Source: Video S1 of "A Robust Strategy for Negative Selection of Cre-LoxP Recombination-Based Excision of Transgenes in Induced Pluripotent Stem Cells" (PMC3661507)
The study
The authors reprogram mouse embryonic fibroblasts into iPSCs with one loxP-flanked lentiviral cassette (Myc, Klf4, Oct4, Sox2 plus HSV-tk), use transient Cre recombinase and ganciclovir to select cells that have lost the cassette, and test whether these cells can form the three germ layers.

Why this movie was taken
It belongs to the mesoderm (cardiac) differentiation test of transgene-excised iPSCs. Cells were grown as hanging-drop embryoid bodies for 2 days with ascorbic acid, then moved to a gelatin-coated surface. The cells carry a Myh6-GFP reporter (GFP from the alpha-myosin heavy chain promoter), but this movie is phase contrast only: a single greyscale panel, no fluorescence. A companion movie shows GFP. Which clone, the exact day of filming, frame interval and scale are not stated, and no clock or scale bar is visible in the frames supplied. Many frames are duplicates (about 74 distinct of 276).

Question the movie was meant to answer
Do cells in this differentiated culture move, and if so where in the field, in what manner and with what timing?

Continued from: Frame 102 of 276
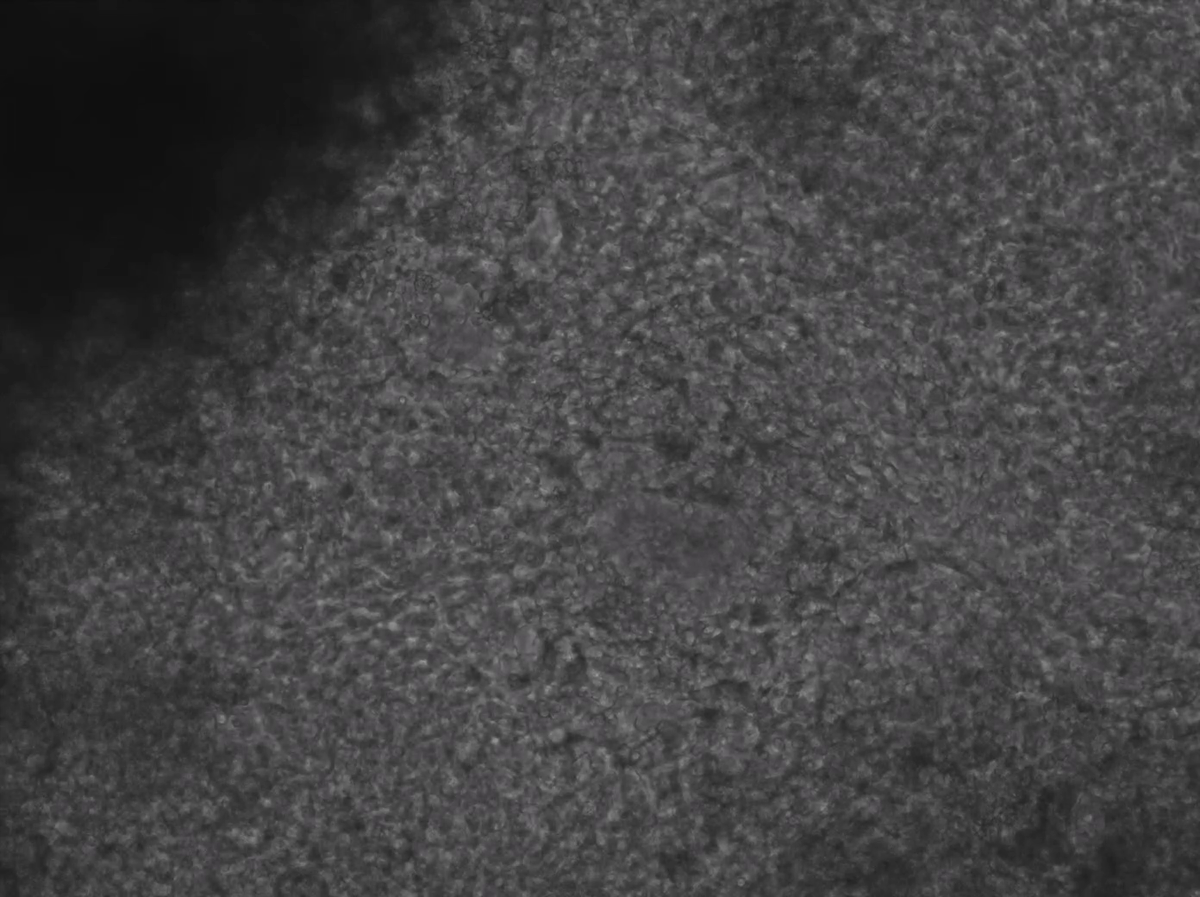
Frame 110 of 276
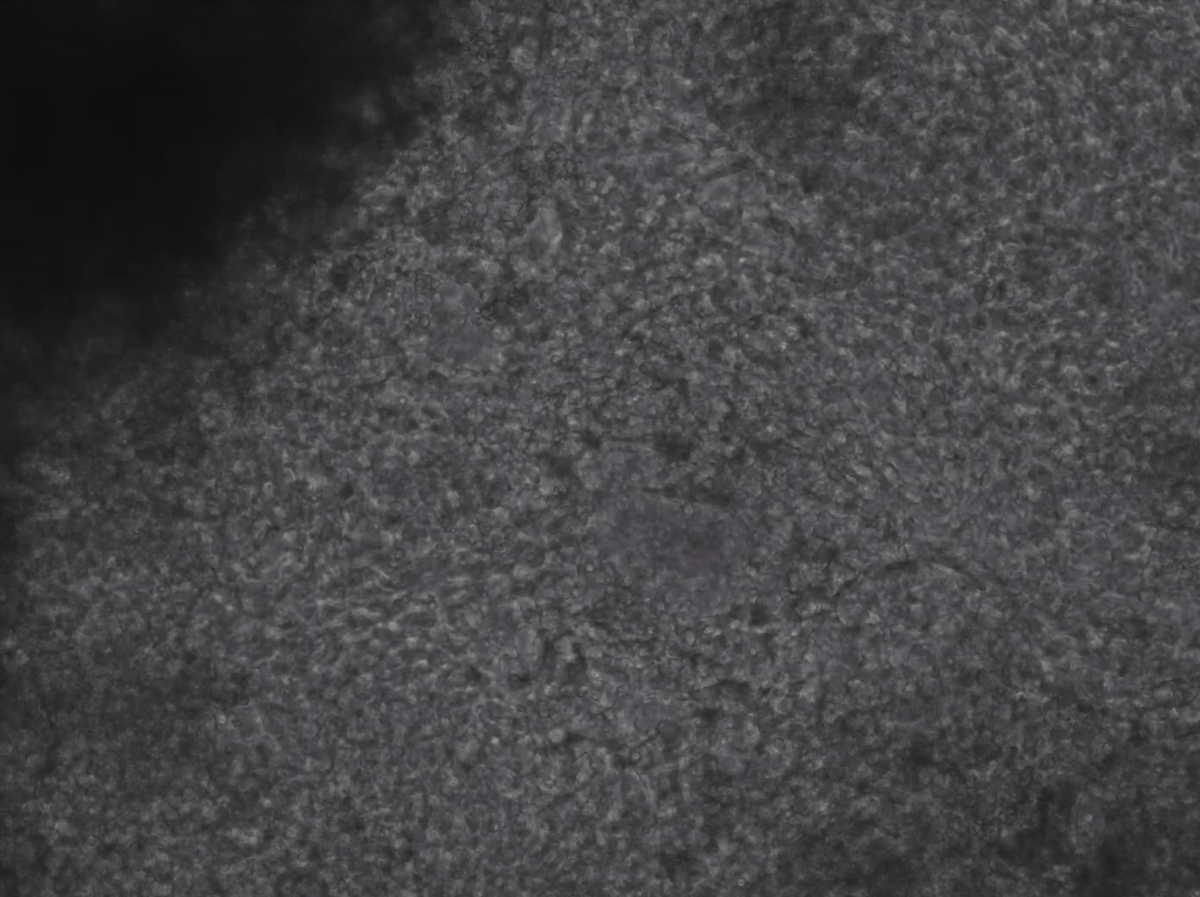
The outgrowth stays at mechanical rest, with no patch of cells shortening or recoiling. Left of the hooked gap pair, a group of cells or cell borders looks elongated and roughly aligned. These cells would be a sensitive place to see a pull along their length, yet the bright granules among them keep their spacing from each other and from the gap pair. The slight changes in grain and contrast have no shared direction.

Such alignment probably reflects crowding, spreading or steady tension borne by adhesions. Fibroblast-like cells can show it as readily as young muscle, so it does not identify cardiomyocytes. The interval is only about a quarter of a second if playback is near real time, and the layer had already settled from its last movement, so any heart cells here are probably between action potentials.

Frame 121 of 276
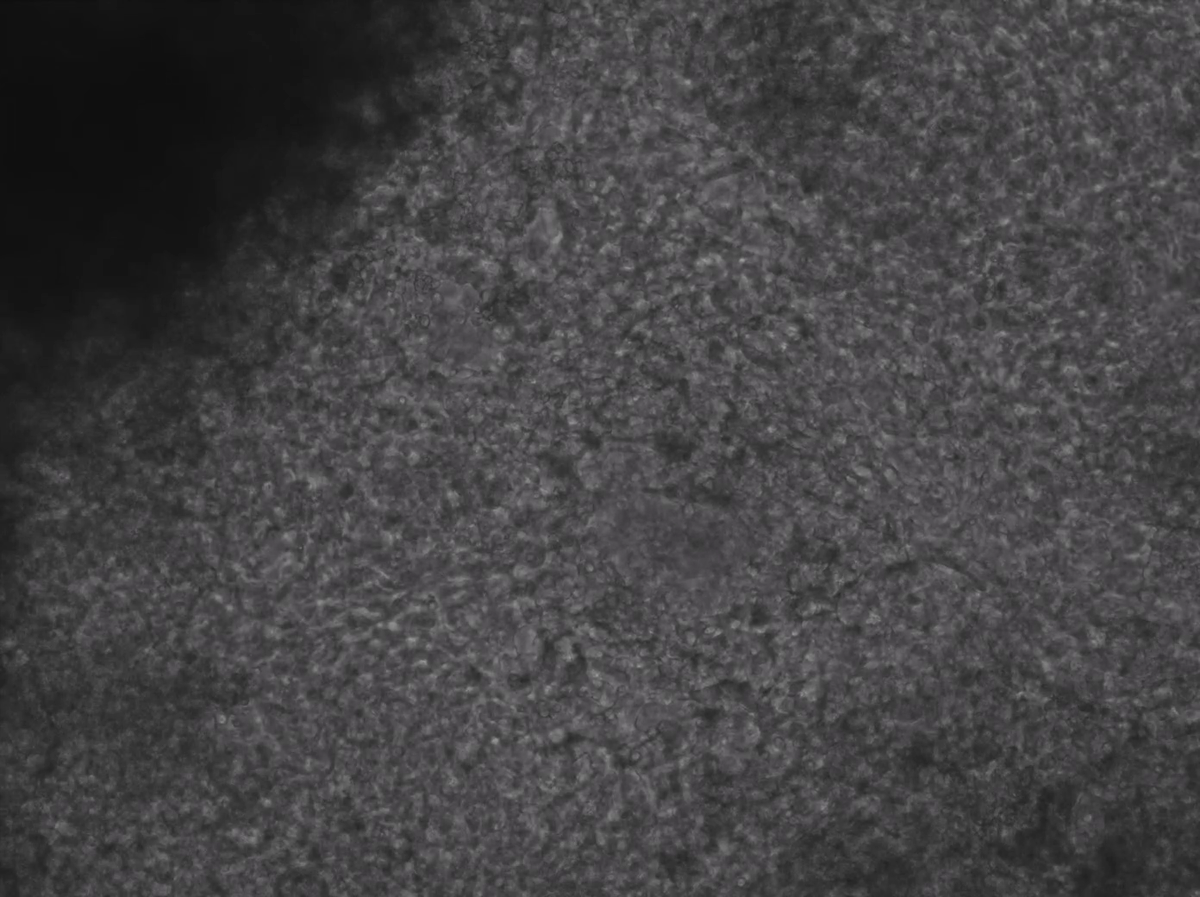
A new beat starts at the margin of the outgrowth at the very end of this interval, after the cells have held still. In the last new image, cells around the foot and crest of the arched line draw together: those above move down, those below move up and those on the patch side move outward, so that they meet at a point near the arch's foot. The arch itself is carried slightly toward the outer margin. At the same moment the small islet beyond the arch shifts outward. The smooth patch has scarcely moved, and the cells nearer the dark corner are still at rest.

This is a local convergence and not drift or flicker, since cells on opposite sides move in opposite directions and the rest of the field is unchanged. Probably the cells at this rim have been excited first and are shortening against a main patch that is still relaxed. The islet may be earlier still, because it was also moving at frame 25 when this rim was not.

Such a sequence would fit excitation entering from the outer margin and spreading inward through gap junctions. Movement cannot show current, however: a region can also move first because it contracts faster or is less loaded.

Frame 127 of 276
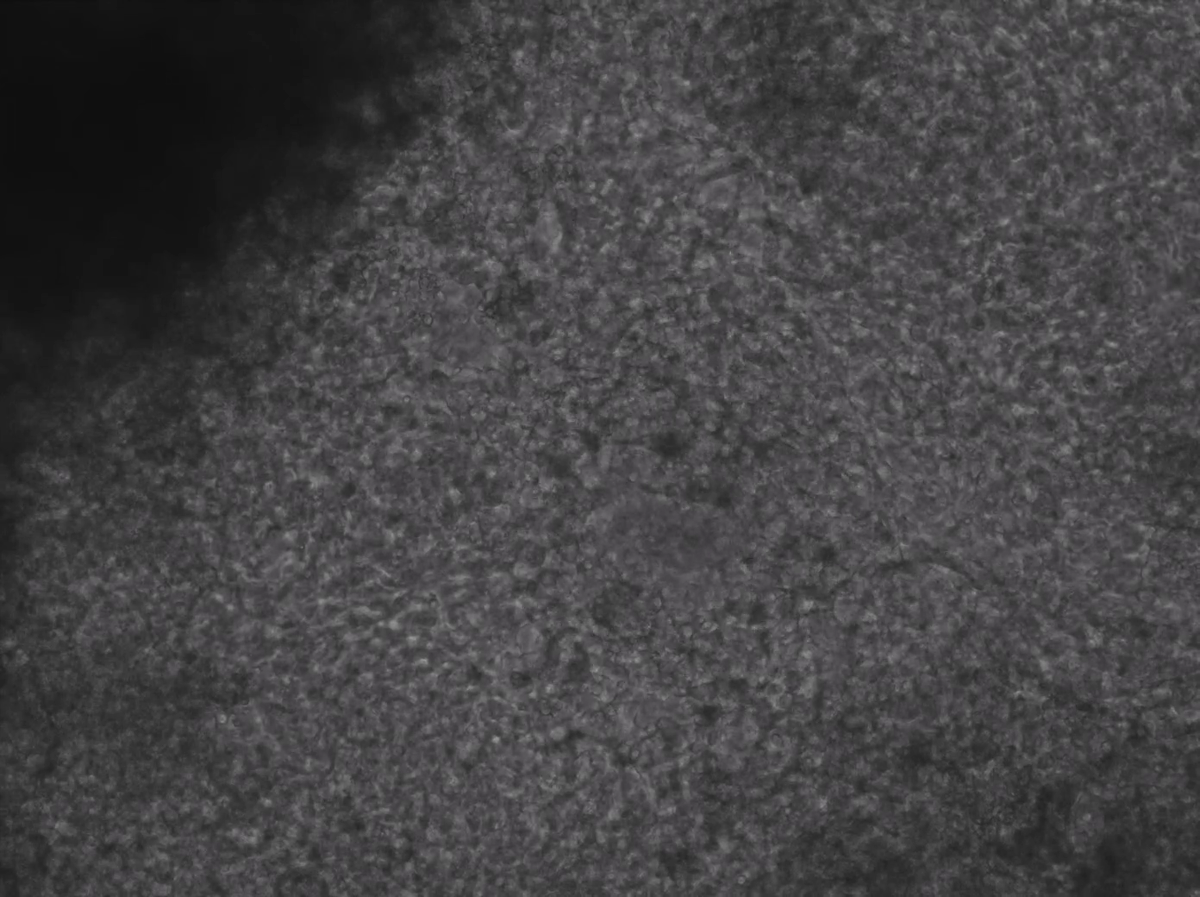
The outgrowth contracts fully again, in the same form as at frame 31. Cells over more than half the field are pulled toward the region just beyond the larger dark gap: the arched line slides inward, the streaks above it move further still, the smooth patch is drawn up and inward, and the gap pair moves in from the other side. The dark, rounded area reappears below the patch and the slit right of the gap pair fades. The edge beside the dark corner moves hardly at all.

The rim by the arch, which had begun to shorten around its own centre, is now swept the other way as the main patch pulls. Probably the calcium rise has reached the whole coupled patch, and its greater mass of contracting cells outpulls the rim. Texture changes show that the thick layer also tilts or bulges through focus, but the sideways pull is the main movement.

If playback is near real time, this contraction follows the first by 3.2 seconds, with the tail of a probable beat about halfway between, so the spacing is near 1.6 seconds. Phase contrast alone does not identify the pulling cells; in the companion recording, Myh6-GFP cells form a patch that overlies this region and pulls in the same pattern.

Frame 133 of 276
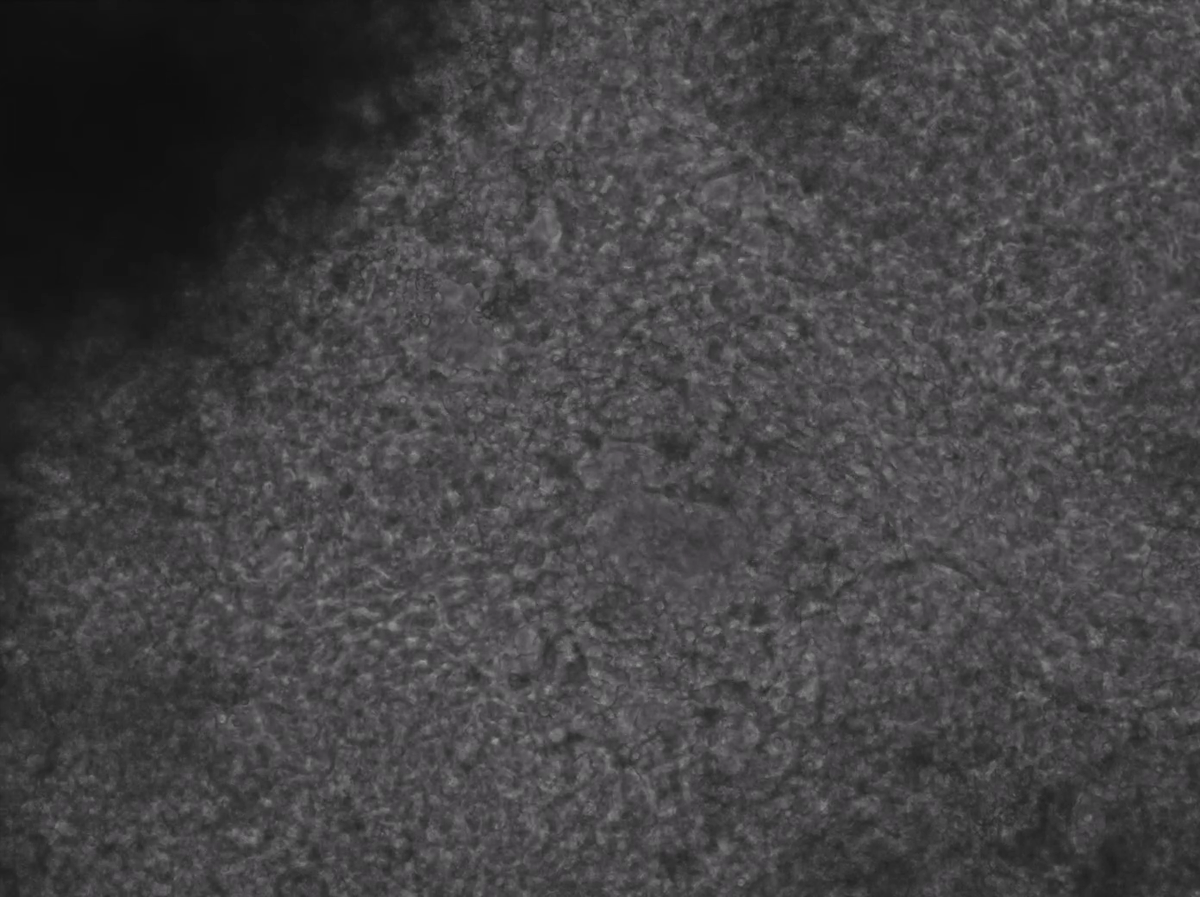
The outgrowth now springs back, completing another contraction and relaxation. The cells barely change until late in the interval, then spread outward together between two new images: the smooth patch moves down and toward the arch, the arched line and its streaks slide back outward, the gap pair withdraws, and the dark, rounded area beneath the patch flattens and fades. The dark corner's edge shifts by less than a pixel, so drift of the whole culture is unlikely.

The drawn-in state is brief compared with the rest before it and the layer converges to reach it, so it is the contracted one. About 85 per cent of the displacement is recovered in this step, leaving the layer slightly inward, as after the release at frame 37. Underneath, calcium is probably being cleared, myosin releases actin, and stretched neighbours and adhesions pull the patch open.

Only one new image shows the fully contracted form. If playback is near real time, that form therefore lasted less than 0.4 seconds, which is plausible for a mouse cardiomyocyte twitch. With new images about 0.2 seconds apart, relative speeds of shortening and relaxation cannot be read.

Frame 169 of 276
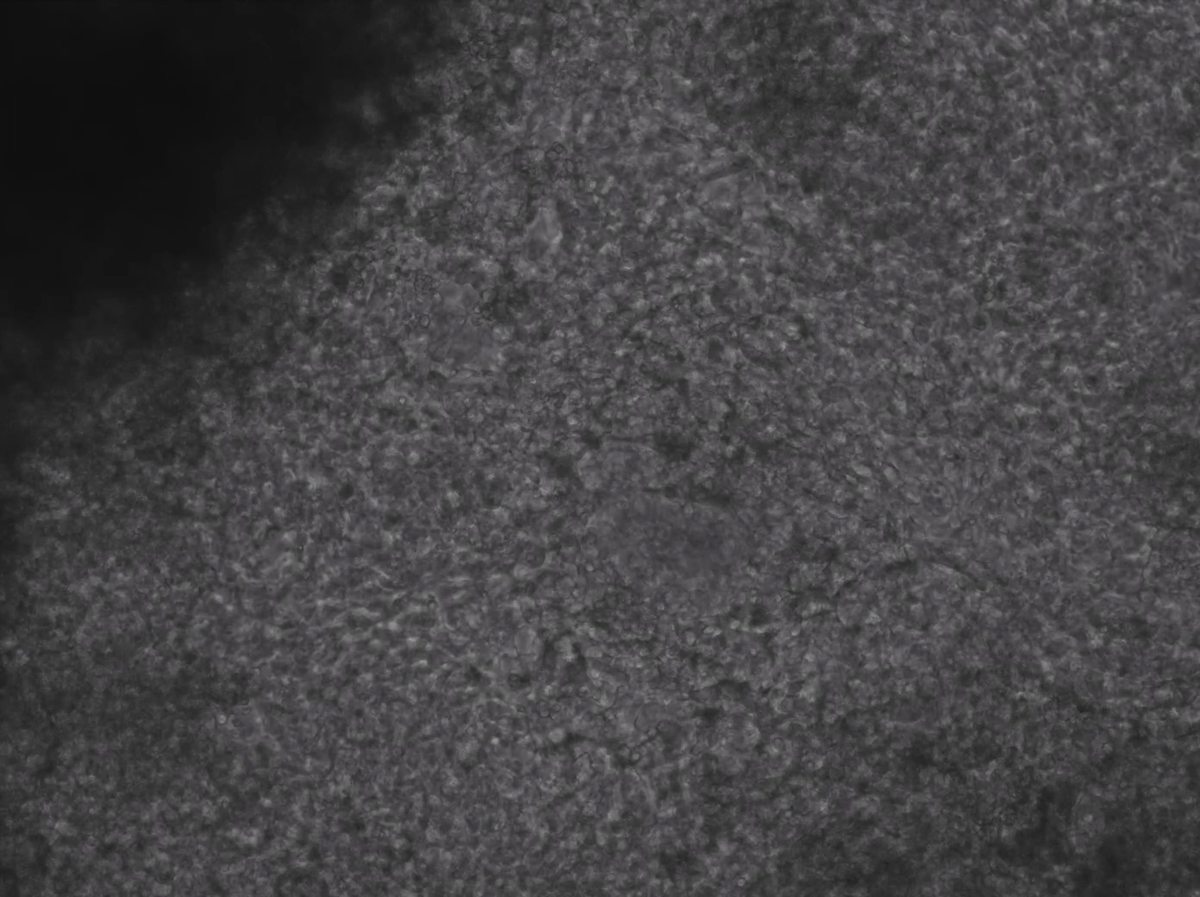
The outgrowth settles the last part of the way and then rests, with no new contraction. Just after the fast recoil its cells still lie slightly inward; the arch, the streaks above it and the smooth patch then creep outward by ever smaller steps and are still by about the middle of the interval. As they do, the streaks sharpen, the slit right of the gap pair darkens and the rounded area below the patch flattens. These are the marks of the relaxed layer, reached gradually.

The remaining displacement falls with a time constant near 0.3 seconds if playback is near real time. Probably elastic recoil returns most of the strain quickly, then matrix and passive neighbours yield viscously; slow calcium clearance could contribute.

By the end the cells lie within about a tenth of a pixel of where they were before the last beat. Crawling would have left a net shift, so the strain seems to be held elastically by adhesions and fully returned. The rest lasts about 1.2 seconds here, which any pacemaker-like cells would spend drifting toward threshold.

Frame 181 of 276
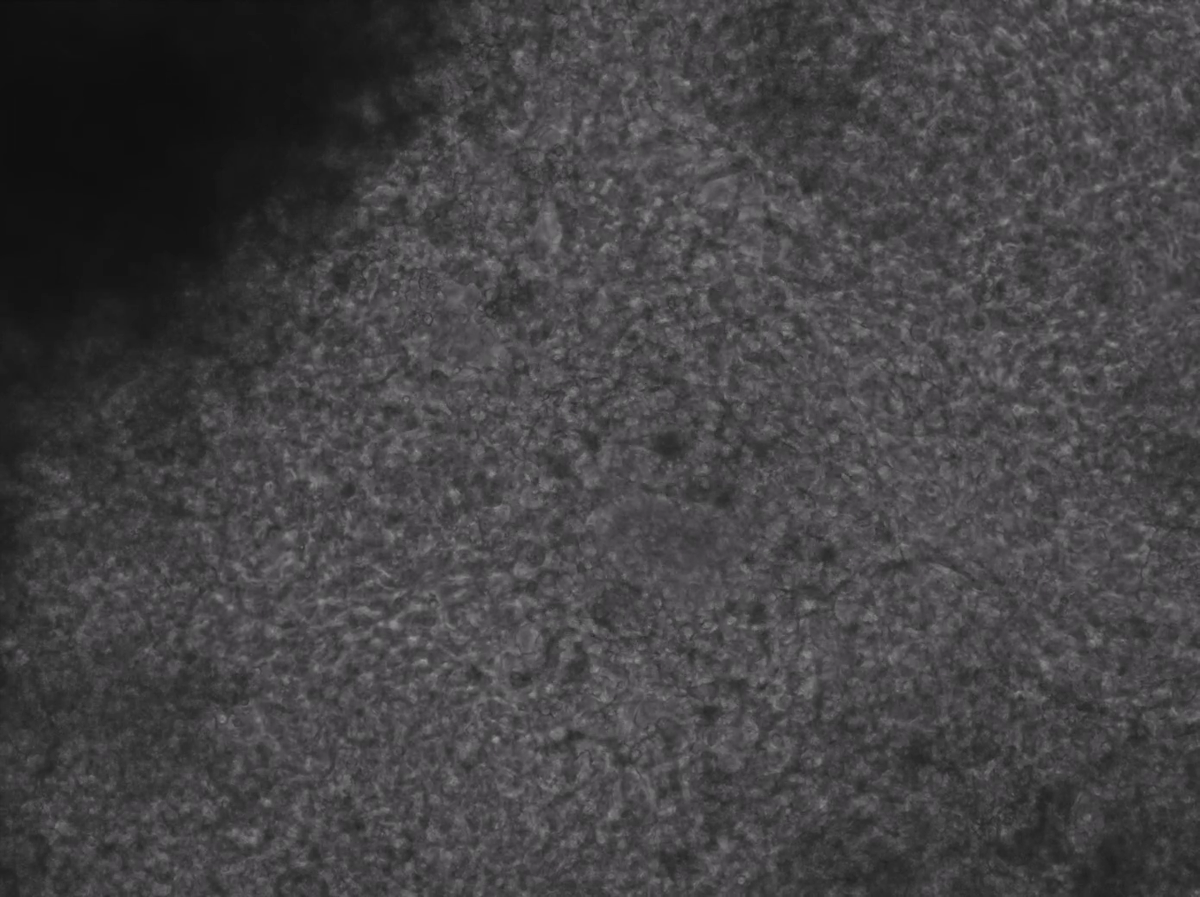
The outgrowth contracts again, and this time both its start and its full form appear. The cells hold still at first. Then the rim around the arch's foot draws together on its own, while the islet beyond it shifts outward and the cells nearer the dark corner stay at rest. In the next new image the whole patch pulls toward the region beyond the larger dark gap: the arch and its streaks, just displaced outward or downward, are swept inward, the smooth patch is drawn up, the flat slit along its upper edge becomes a rounder gap, and the dark, rounded area returns beneath it. The dark corner's edge moves by less than a pixel.

The same order, rim before main patch, was seen at frames 121 and 127. Repetition makes chance unlikely and favours excitation that regularly enters near this outer margin and spreads inward through coupled cells, though earlier movement does not prove earlier firing.

If playback is near real time, this beat follows the last by 1.8 seconds and goes from rim to whole patch within about 0.2 seconds. The movement is mainly a sideways convergence of a few per cent, with some tilting through focus.

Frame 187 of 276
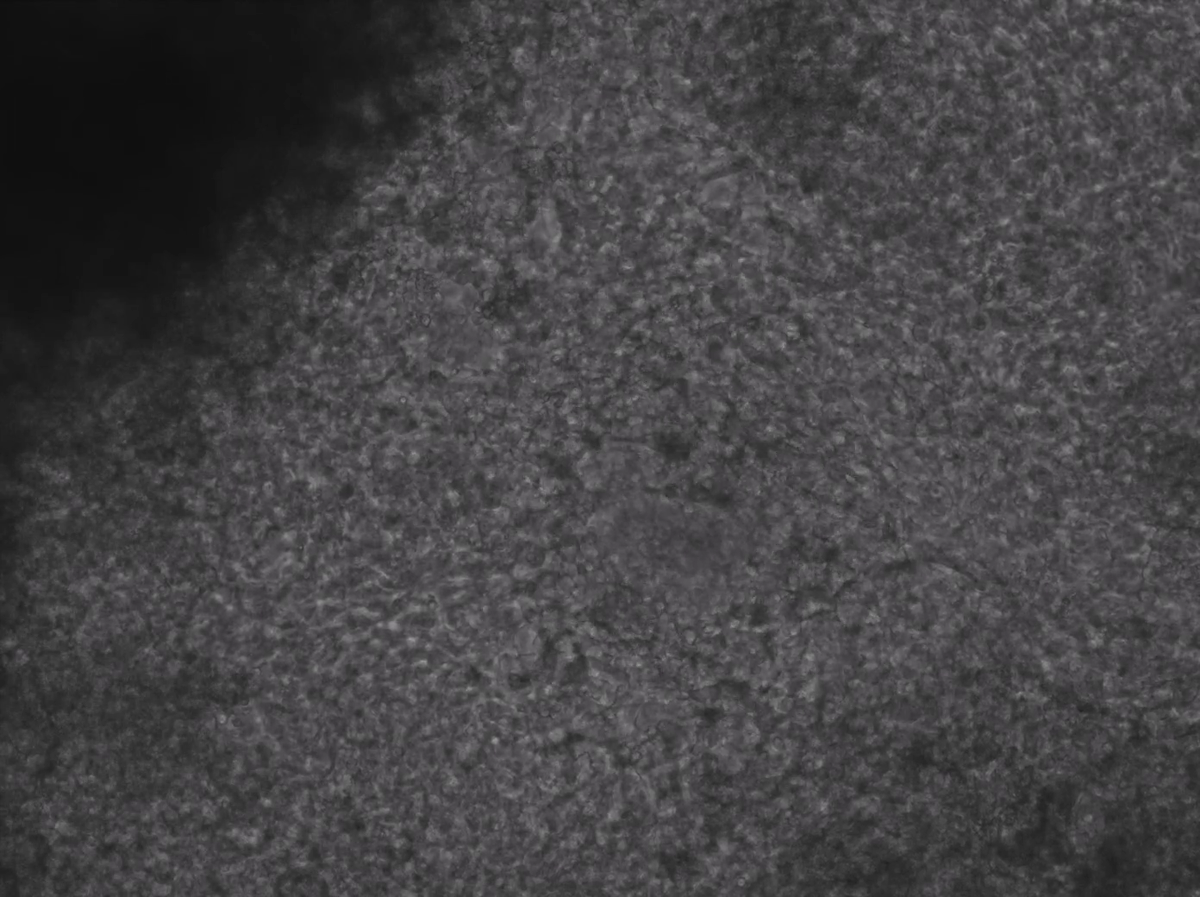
The outgrowth springs back again, so the same cells have now gone through another contraction and release. They hold the drawn-in form until the end of the interval, then spread together: the smooth patch moves down and toward the arch, the arch and its streaks slide outward, the dark, rounded area flattens, and the gap along the patch's upper edge closes down to a slit. The dark corner's edge returns the small distance it had moved.

About 85 per cent of the displacement is recovered in this step, just as in the release at frame 133, and the layer is left slightly inward along the same directions. So constant a recoil suggests that the same elastic elements, probably matrix, adhesions and stretched passive neighbours, reopen the patch each time. Underneath, SERCA pumps and sodium-calcium exchange are probably lowering calcium so that cross-bridges detach.

If playback is near real time, the fully contracted form again lasted less than 0.4 seconds, since it appears in one new image only. That fits a cardiac twitch much better than crawling. New images come about 0.2 seconds apart, so the release may be slower than its single step makes it look.

